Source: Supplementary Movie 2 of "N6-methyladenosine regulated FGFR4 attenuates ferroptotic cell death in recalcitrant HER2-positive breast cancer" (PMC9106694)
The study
The authors work on HER2-positive breast cancer that does not respond to anti-HER2 drugs such as trastuzumab, and test what the receptor tyrosine kinase FGFR4 does in these cells, using gene repression and roblitinib, a selective FGFR4 inhibitor.

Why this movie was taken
It records the morphology of cultured MDA-MB-453 cells, a human HER2-positive breast cancer line with intrinsic anti-HER2 resistance, over time in drug. Three panels side by side, labelled DMSO (left, vehicle control), Roblitinib (middle) and Roblitinib+Fer-1 (right; Fer-1 is ferrostatin-1, an inhibitor of ferroptosis, an iron-dependent form of cell death). The images are greyscale transmitted light, apparently phase contrast, with no fluorescent marker. The printed clock reads 24 h in the first frame and 60 h in the last; what zero refers to is not stated, though it is probably the start of treatment. 281 frames; the interval and the drug doses for this movie are not stated. Scale bar 50 µm in each panel.

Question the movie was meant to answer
How do the shape and appearance of the cells change over time in each of the three conditions, and do the conditions differ?

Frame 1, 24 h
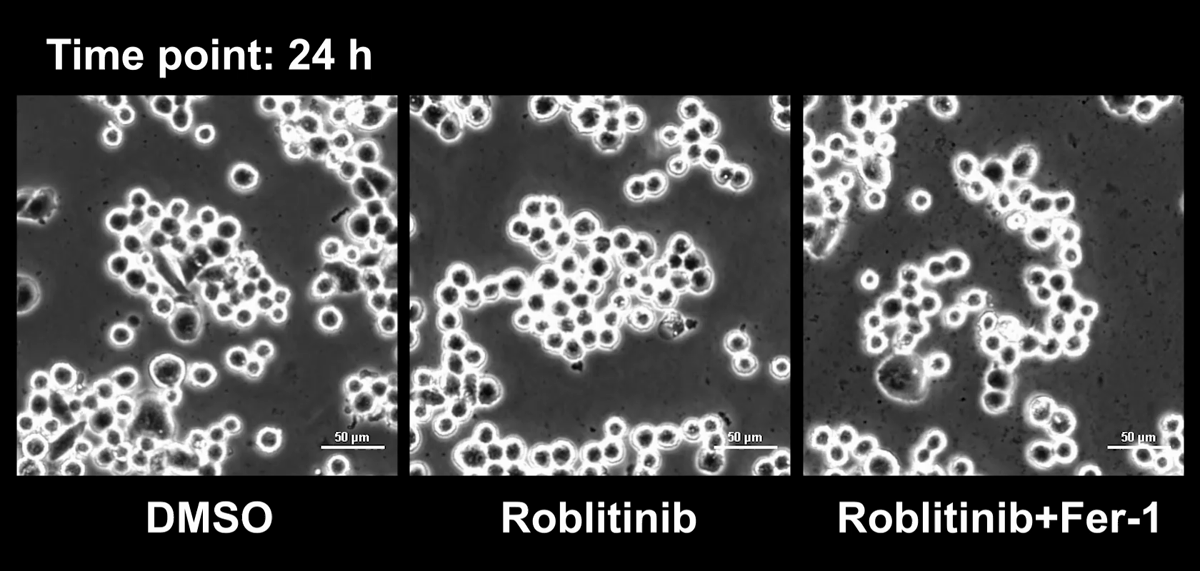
These MDA-MB-453 cells are still mostly intact in all three conditions, so at 24 h no widespread death separates the drug from the vehicle. Most are round, dark-bodied cells with sharp phase halos, the look of thick, weakly spread cells with a sealed membrane, and they cling to one another in clumps and chains, as is typical of this line. The vehicle culture also holds several spindle-shaped or flattened, better-attached cells, and a large flat cell lies in the Fer-1 culture. The roblitinib field has fewer obviously spread cells, but one field cannot show that the drug caused this. A granular, ragged cell at the edge of its central cluster is probably dying. Small bright bodies in the vehicle clumps, and a bright, bubbly cell at the base of the Fer-1 clump, suggest some death or blebbing in every culture already.

In other work, this line carries an activating FGFR4 mutation (Y367C; PMC7224384), giving it growth and survival signalling alongside HER2. Roblitinib blocks the FGFR4 kinase. If that signal also supports antioxidant defence, such as glutathione supply to GPX4, its loss would let iron-driven lipid peroxidation rupture the membrane. Ferrostatin-1 traps lipid radicals, so swelling and lysis under roblitinib that it prevents would point to ferroptosis, whereas death it cannot prevent would point elsewhere.

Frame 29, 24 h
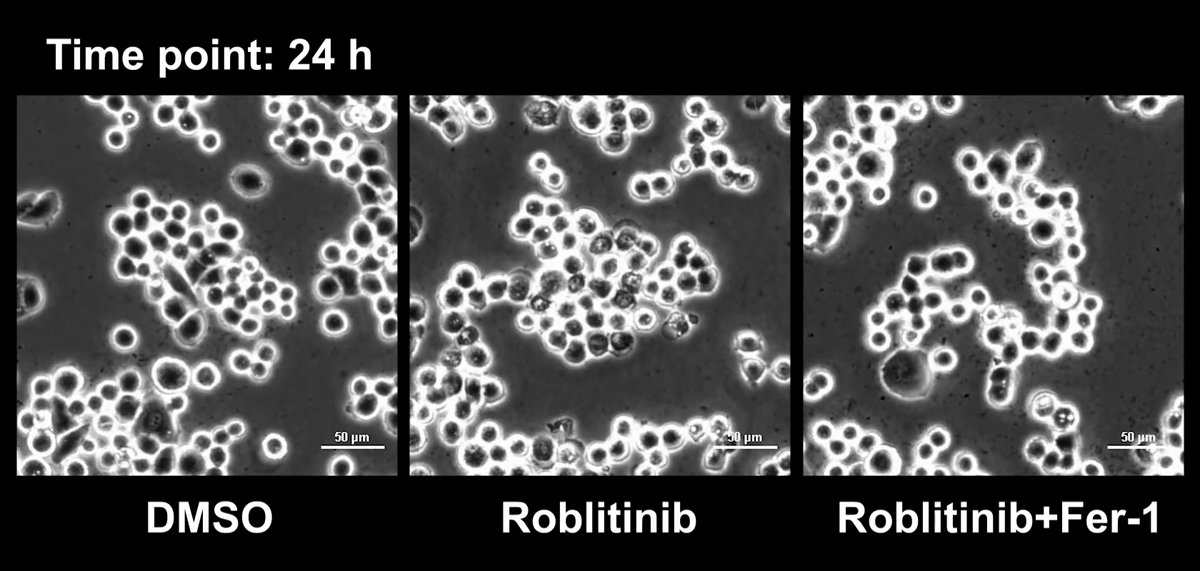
Roblitinib-treated cells have begun to die, while most cells in the other two cultures stay intact. The first clear failure is at the upper edge of the central cluster, where one cell pushes out a pale, balloon-like swelling. Another then turns grey and granular on the cluster's left side, and soon many do so through the cluster and the chain beside it. Their sharp halos fade while their bodies remain in place, as expected if the membrane leaks and the cell loses its dense contents. This looks more like lytic death than apoptosis, which usually shrinks and fragments cells.

Halo loss alone can also mean spreading: a lone vehicle cell flattens but stays smooth. The comparative sparing with ferrostatin-1 fits lipid peroxidation driving the rupture, probably once antioxidant reserves run out, though one field per condition is limited evidence. Deaths appear at scattered sites, so spread between neighbours is not established. The clock still reads 24 h, so it gives no rate.

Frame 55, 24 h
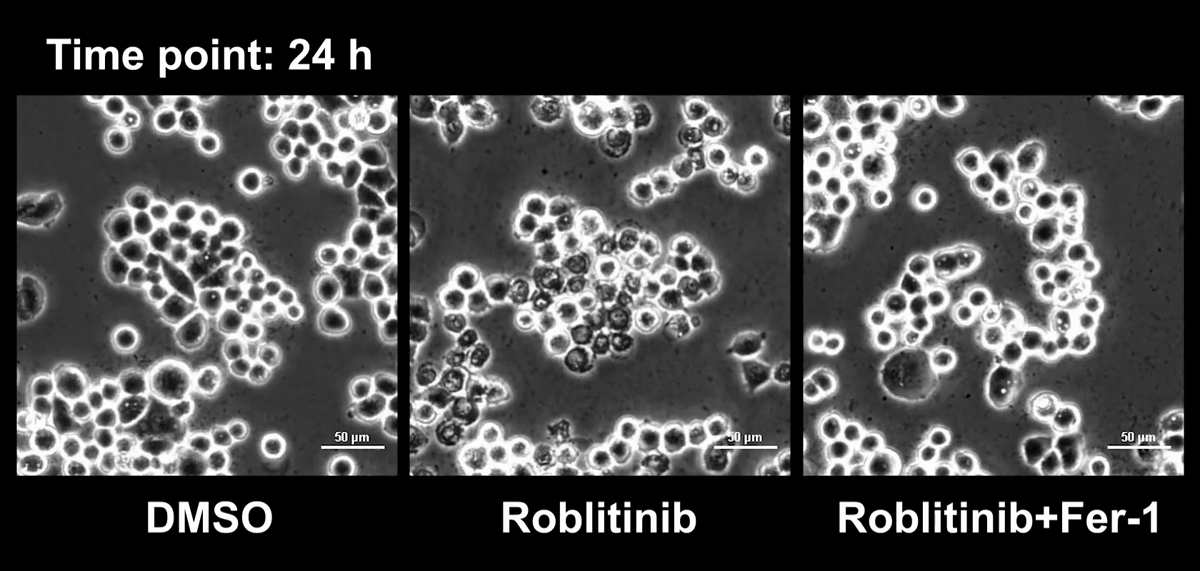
Lytic death keeps spreading through the roblitinib culture. Along the lower edge of the central cluster, first two neighbours and then the cells beside them lose their halos and become dark, coarse-textured ghosts; one looks broader once it fails, consistent with swelling. The branched chain and the groups above also lose cells. The ghosts mostly stay put without splitting into apoptotic bodies, as expected if membranes fail while adhesions hold.

This patch of adjacent deaths makes local spread more plausible than before, and in another system ferroptosis does pass between touching cells (PMC11947162). However, intact cells survive beside ghosts and distant groups die too, so shared timing of antioxidant exhaustion could also explain it. A nearby attached cell instead stretches into a spindle, showing uneven sensitivity.

With ferrostatin-1, most cells keep sealed outlines, some spread, and one rounded cell in the chain splits into two smaller cells that then darken and settle, most likely a mitosis. Cells exposed to roblitinib can therefore still divide when lipid radicals are trapped. In the vehicle culture the lone flattened cell keeps spreading and then pulls up abruptly into a tight, bright sphere, as cells do when entering mitosis, so its halo loss was only spreading.

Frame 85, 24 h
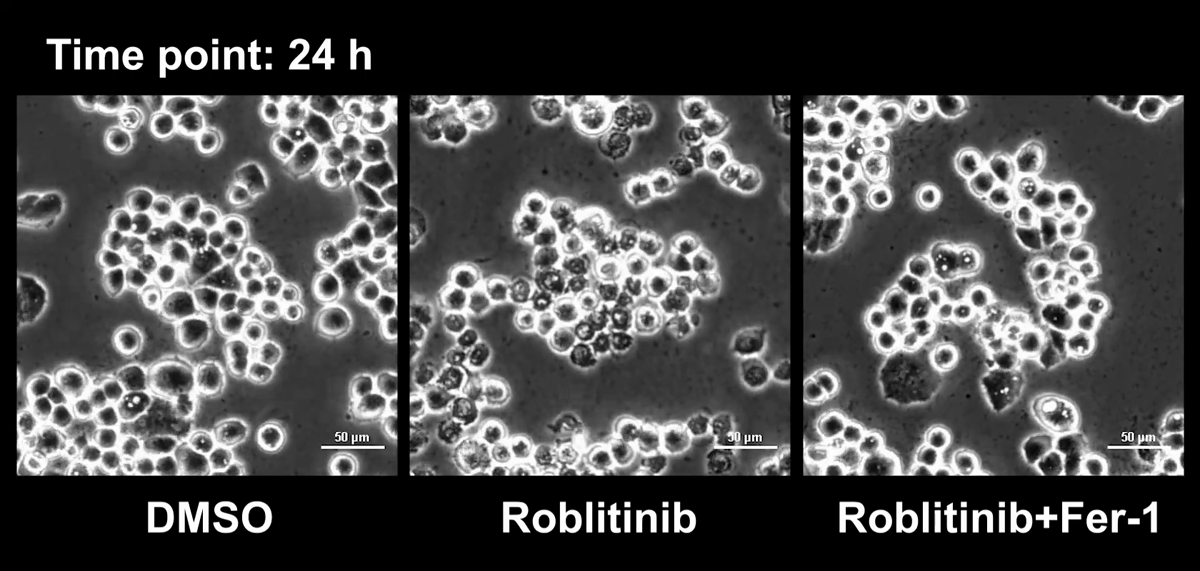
Roblitinib-treated cells are still dying by what looks like lysis, now in places that were intact before. In the chain below the central cluster, two touching cells at one end lose their halos almost together, within a couple of frames, and become dark, coarse ghosts, while the cells further along stay sealed. In the cluster's outer lobe a cell turns pale and swollen, as expected if its membrane can no longer hold back water. The paired failure fits either a signal passed between neighbours or a shared threshold. The spindle-shaped cell noted earlier stays attached, but its angular neighbour rounds up and turns granular, so attachment may only delay injury.

In the vehicle culture the lone rounded cell now completes a mitosis: it lengthens, pinches into two bright daughters, and both spread again while touching.

With ferrostatin-1, most cells stay sealed and a few flatten further, but the patch at the base of the clump, bubbly from the start, grows, and one small cell beside it becomes a coarse, granular body. Some of this is probably death, so protection may be incomplete or another death route may operate. Below the clump, two touching cells, one holding a large bright inclusion, merge abruptly into a single oval body with both inclusions inside, by fusion or by one engulfing the other.

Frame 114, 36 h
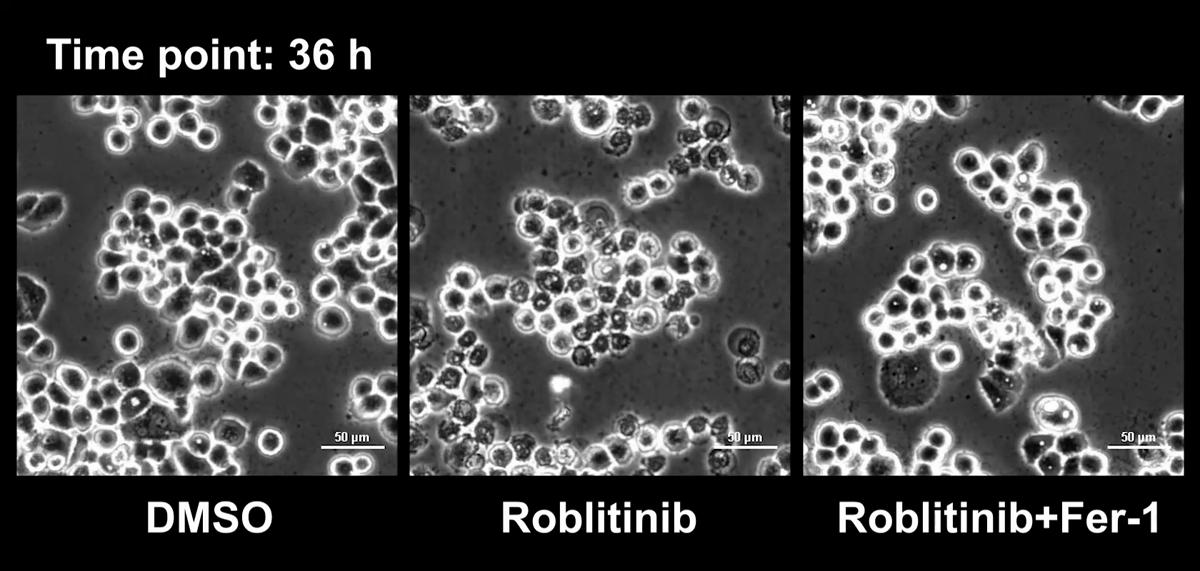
Roblitinib-treated cells are now showing the swollen end stage of lysis, which strengthens the ferroptosis-like reading. The pale cell at the cluster's upper edge gradually expands into a thin-walled balloon with remnants inside, as expected when a damaged membrane admits water. At the cluster's upper tip, a cell pushes out a single smooth, dark bleb while it still keeps its halo; the halo then weakens. In other ferroptotic cells, too, one swelling bleb appears before the membrane breaks down (PMC8167089). In the branched chain above, one cell balloons beside new ghosts. The isolated pair to the side has also rounded into coarse, weak-haloed bodies, the former spindle pushing out a bleb of its own, so that cell was probably delayed rather than resistant.

Some cells remain sealed beside ghosts, perhaps reflecting different antioxidant reserves or iron levels.

With ferrostatin-1, most cells still have intact outlines and the large flat cell stays attached. Late on, one sealed, rounded cell beside the bubbly patch suddenly breaks into small bright bodies, an apoptosis-like death or a disordered division. Vehicle cells reshape and at least one inside the sheet divides. The clock label changes in 12 h steps; if frames are evenly spaced from 24 h, each is about 8 minutes, so the first failures came roughly 2 h into the recording.

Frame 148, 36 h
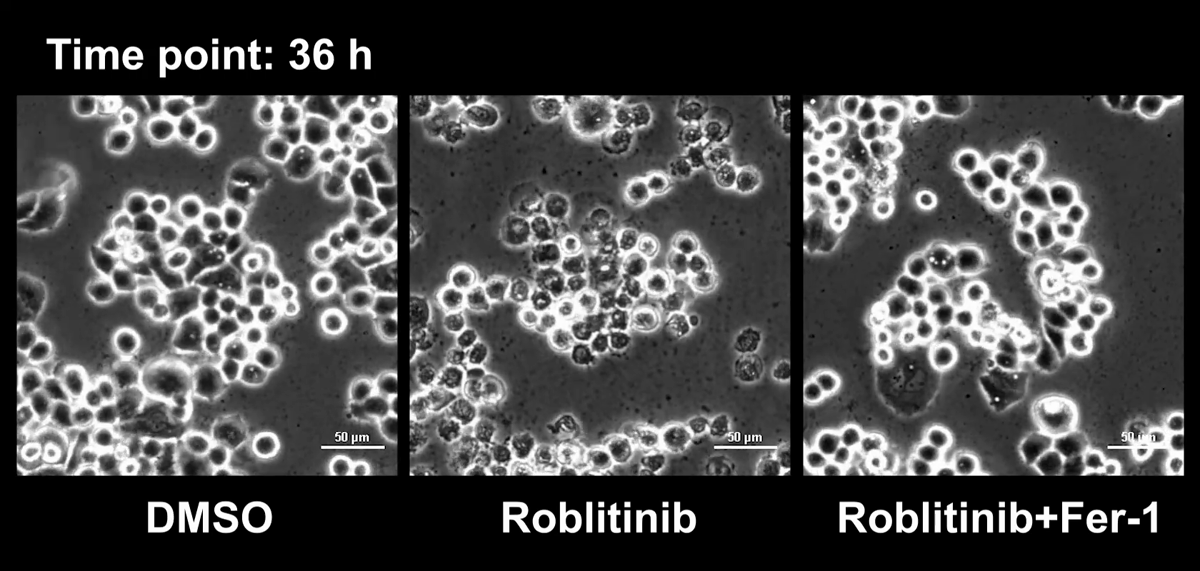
Roblitinib-treated cells are still lysing, and one now shows the order of failure. The cell at the cluster's upper tip, whose dark bleb came before its halo was lost, turns coarse and granular while the bleb swells into a thin-walled balloon, with remnants pushed to one side; the balloon then pales toward the look of the medium. Water entry through a partly leaky membrane therefore probably comes first, and the dense contents escape afterwards. The sealed cell touching it broadens and pales while still haloed, then collapses into a dark, granular ghost from one frame to the next, within about 8 minutes, so its final rupture is abrupt. That sequence suits a signal passed between neighbours, but independent exhaustion of antioxidants remains possible. In the lower chain a swollen cell enlarges too, while several cells in the cluster's side arm stay sealed.

With ferrostatin-1, most cells keep sharp halos and the flat cell stays attached. However, a large granular cell in the upper group bursts into a ragged body with debris around it, a clear death that ferrostatin-1 did not prevent. Vehicle cells flatten into more angular shapes, and another cell within the sheet splits into two that settle among their neighbours.

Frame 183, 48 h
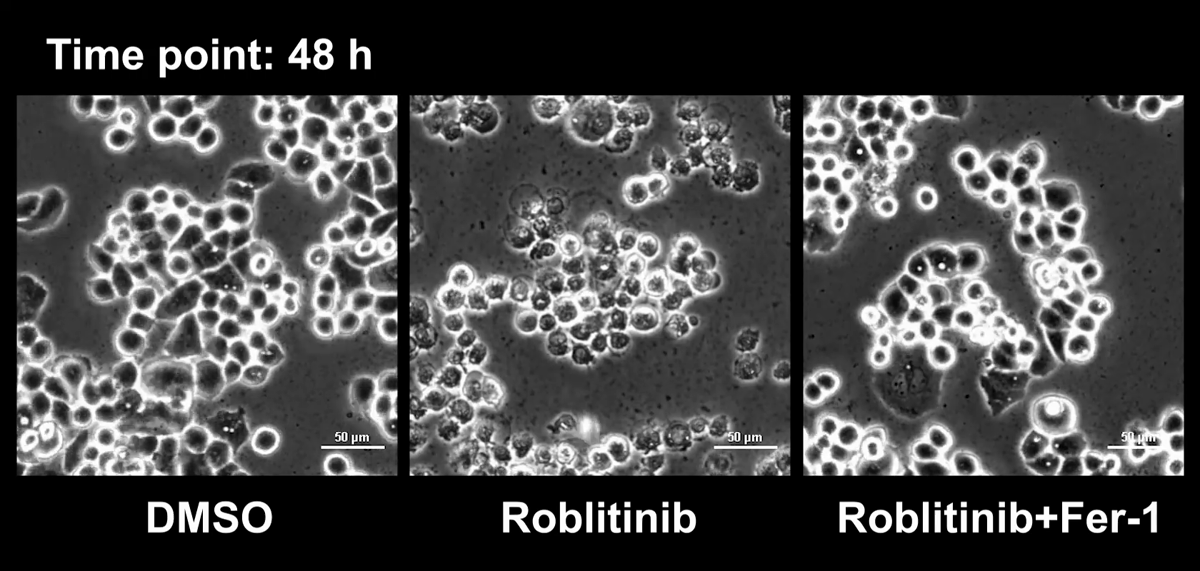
Roblitinib-treated cells that had outlasted their neighbours are now failing, so survival beside ghosts mostly meant delay rather than resistance. At the cluster's lower left edge, one cell loses its halo and turns granular, and its haloed neighbour pales later. In the side arm noted as sealed, two cells push out smooth, dark blebs while parts of their halos persist, as expected if water enters before the dense cytoplasm escapes. The bottom chain's end cells darken without fragmenting. At the upper tip, a rounded ghost contracts into a smaller body, probably as leaked cytoplasm leaves collapsed remains around the nucleus. Deaths remain staggered, suggesting reserves run out at different times; local spread is still unproven. A few cells, including an attached pair above the cluster, keep bright halos.

Vehicle cells are plainly cycling: two rounded cells at the edge of a neighbouring group split one after the other, the second after showing a bar across its middle, probably a metaphase plate, and leave four sealed daughters. Others flatten and tile into a tighter, polygonal sheet. With ferrostatin-1, most cells stay sealed and some broaden in the curved chain, while the bubbly patch remains local and the ragged body stays in place. That sustained protection supports lipid peroxidation as the main killer, although some death persists.

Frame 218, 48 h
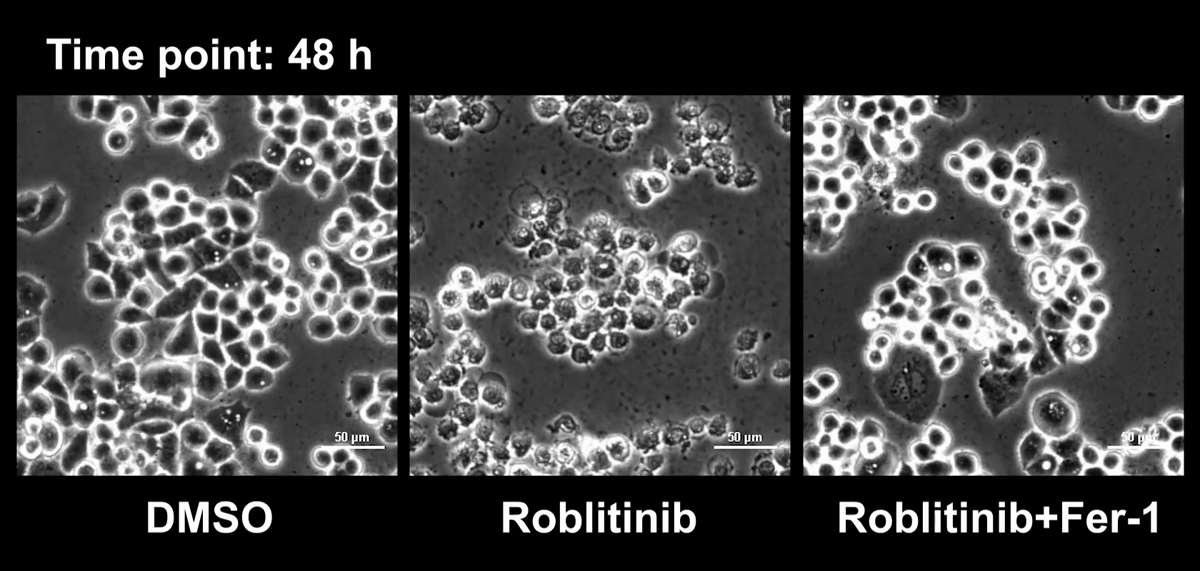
Dividing and dying cells continue to separate the cultures. Vehicle cells are still cycling: the lone, bright, rounded cell beside the sheet splits into two smaller, sealed cells that stay close together, and a rounded cell at the field's lower edge appears to divide too. With ferrostatin-1, an isolated round cell likewise lengthens and separates into a pair that stays attached, the second clear division in that field, so rescued cells keep some capacity to divide as well as an intact membrane, though two divisions say little about rate.

Roblitinib-treated cells show no comparable division. In the pair above the cluster, one cell bulges out a dark bleb and then breaks up along one side, while its partner keeps its halo. The dark blebs on the side arm swell into thin-walled balloons, and within about 2 h their interior fades from darker than the medium to nearly its tone, as expected if cytosol that first filled them leaks out. The lower chain balloons as well, leaving few clearly healthy cells.

Ferrostatin-1 does not keep every cell unchanged: in the large, rounded cell below the clump, the big bright inclusion abruptly breaks into many granules, yet the cell keeps its rim. That could be a vacuole or an engulfed cell being broken down; the cell itself need not be dying.

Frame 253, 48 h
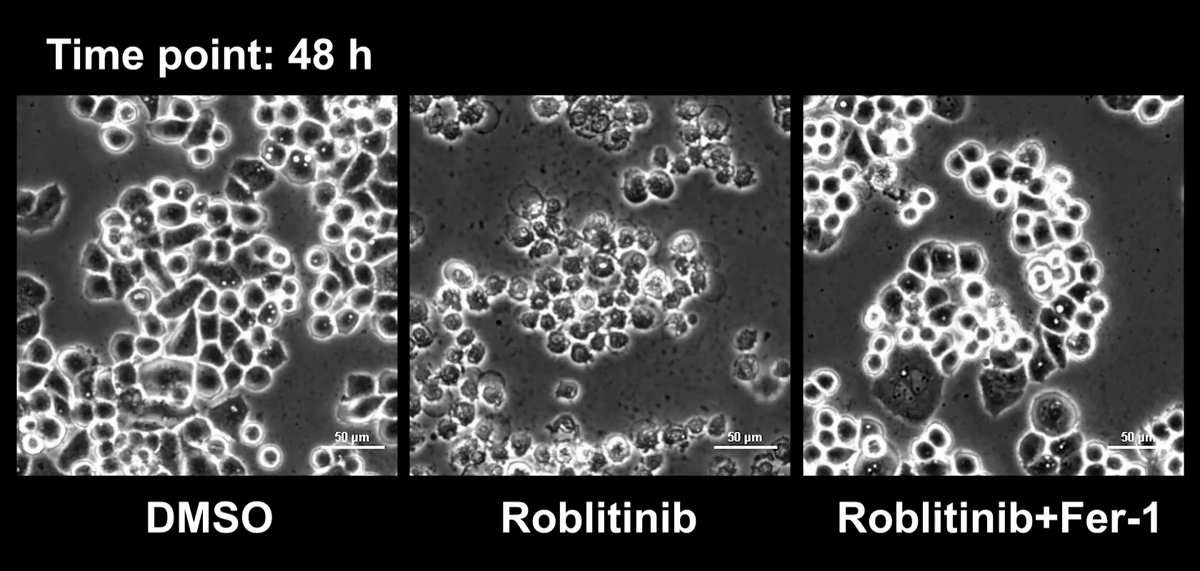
Roblitinib has nearly exhausted its intact survivors, while vehicle cells keep proliferating. In the pair above the cluster, the cell that had already blebbed darkens further, and its partner, the last of the two with a bright halo, now turns dark and granular in place, as expected once membranes leak and dense cytoplasm is lost. Its late failure again means delay rather than resistance. An oval cell at the end of the side chain still keeps a bright rim. Elsewhere the ghosts change little, so most of this culture is past the point of active death.

In the vehicle sheet, a large cell at the left margin draws up into a tight, bright sphere and is then replaced by two smaller sealed cells, most likely mitosis. A flat cell near the sheet's centre also rounds up and splits into two, which settle back among their neighbours. Some cells carry bright inclusions, probably vacuoles or lipid droplets, without lysing.

With ferrostatin-1, most cells stay sealed. The large granular cell below the clump is still whole, which weakens the idea that it is dying. The ragged body near the upper group is the remains of the cell that burst earlier, so it is not a new death.

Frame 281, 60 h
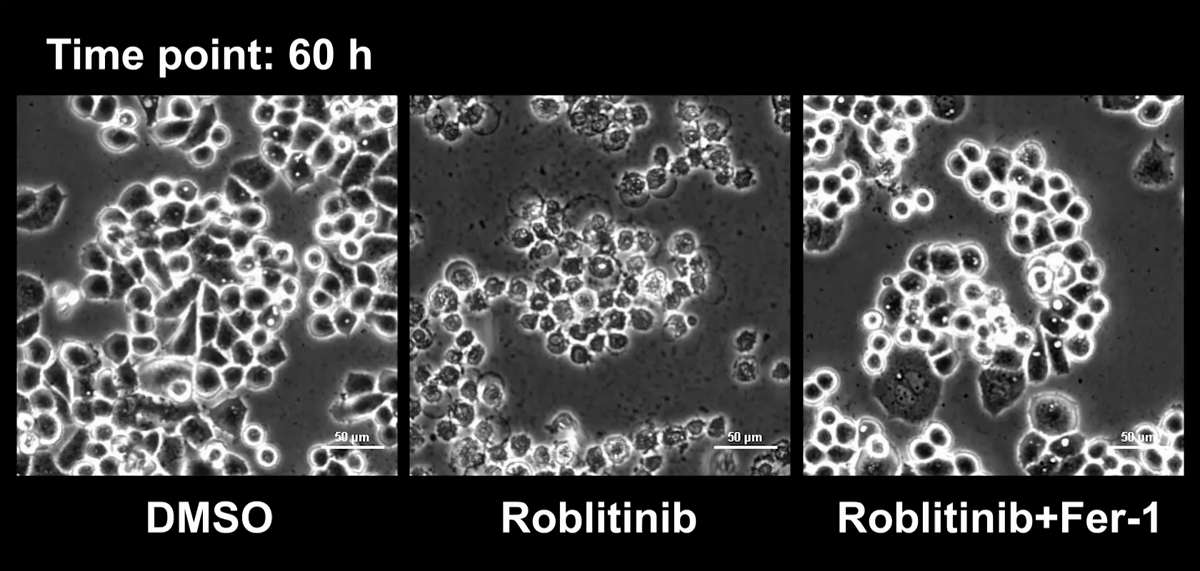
With ferrostatin-1, cells stay viable enough to attach anew. A bright, round cell lands in the empty gap at the clump's far side, then over roughly 2 to 3 h flattens into an angular, dark-bodied cell with a pointed process and stays there, which needs working adhesions and cytoskeleton as well as a sealed membrane. The large granular cell below the clump keeps its rim, so it was probably not dying. The bubbly patch remains confined.

Roblitinib-treated ghosts mostly hold their form, so this culture has passed its main wave of death, but the last holdouts still fail. In the pair above the cluster, both cells shrink to small dark remnants, each set in a thin-walled balloon that expands to one side, the same swelling seen in earlier deaths. The oval cell at the end of the side chain, bright-rimmed until now, dims and shows its granular body inside a swollen outline.

Vehicle cells stay tightly packed and sealed despite a few bright inclusions. The sustained contrast favours ferroptosis as the main death route after roblitinib treatment, but morphology alone cannot show lipid peroxidation, and one field per condition cannot measure the rescue.

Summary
MDA-MB-453 cells in all three cultures start mostly sealed, clumped and weakly spread. In other work this line carries an activating FGFR4 mutation (PMC7224384); blocking that kinase probably lowers antioxidant defence until lipid peroxidation breaks the membrane. Roblitinib-treated cells begin lysing under the 24 h label: they lose their halos and become dark, granular ghosts that stay in place. The label changes are evenly spaced, at about 8 minutes per frame, which puts the first failures near 26 h and the steepest loss of halos between about 27 and 30 h; the rest fail gradually. From then on many dying cells inflate into thin-walled balloons, and by 60 h the culture is largely ghosts, with few if any clearly healthy cells. Vehicle cells meanwhile flatten, divide repeatedly from the first hours onward, and pack into a polygonal sheet. With roblitinib plus ferrostatin-1, most cells remain sealed through 60 h, some spread, at least two divide, and one attaches anew late on. Protection is not complete: one large cell bursts under the 36 h label and a bubbly patch, present from the start, persists.

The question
The three conditions differ, and the movie answers the morphological question clearly for these fields. The second 24 h frame shows roblitinib-treated cells turning granular while the other cultures stay mostly intact; the 36 and 48 h frames show swelling and late failures; the 60 h frame shows ghosts beside a tight vehicle sheet and mostly sealed ferrostatin-1-treated cells. By the end the area of bright halo has fallen by about five sixths under roblitinib, by about a fifth with ferrostatin-1, and by under a third in vehicle, where spreading accounts for much of it. The mechanism is answered only partly here. Rescue by ferrostatin-1 favours ferroptosis, but this movie does not measure lipid peroxidation, shows one field per condition, and includes no ferrostatin-1-only control. The paper's companion movie of the same line (Supplementary Movie 4) helps: the lipid-peroxide probe Liperfluo brightens in many roblitinib-treated cells before the membrane-impermeant dye Sytox enters, and both stay nearly absent with ferrostatin-1. Neither movie can show that FGFR4 is the target responsible.

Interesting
First, neighbouring roblitinib-treated cells often fail close together, yet sealed cells persist beside ghosts. Ferroptosis can pass through cell contacts (PMC11947162), and long-range waves have been reported at about 5.5 µm per minute (PMC11639682). Such a wave would cross this field in about an hour, whereas deaths here stay scattered over more than 30 h, so one fast wave is unlikely. I have low confidence in local spread; map death times against a randomised model and compare sparse with clumped cells.

Second, several cells push out a smooth, dark bleb while still haloed, and only later turn granular as the balloon pales toward the medium; others turn granular with no visible bleb. Small leaks may draw in water before large molecules escape, as osmoprotectant experiments in other ferroptotic cells suggest (PMC8167089). I am moderately sure of the order in the blebbing cells. Time entry of dyes of different sizes against swelling, then add osmoprotectants of different sizes.

Third, bright, ring-like bodies appear in the ferrostatin-1 chain. One arrives abruptly on top of the chain early under the 24 h label, and nested rings are seen from about 36 h to 60 h; similar rings, some cupped by a crescent-shaped cell, occur in the vehicle culture. Rounded cells resting on others explain the first arrival, but the cupped ones could be cells engulfed by neighbours or large vacuoles, so I have low confidence in any single reading. Their presence in vehicle argues against a response specific to rescue. Label membranes and nuclei, image in three dimensions, and test a ROCK inhibitor, which blocks entosis in other cells.

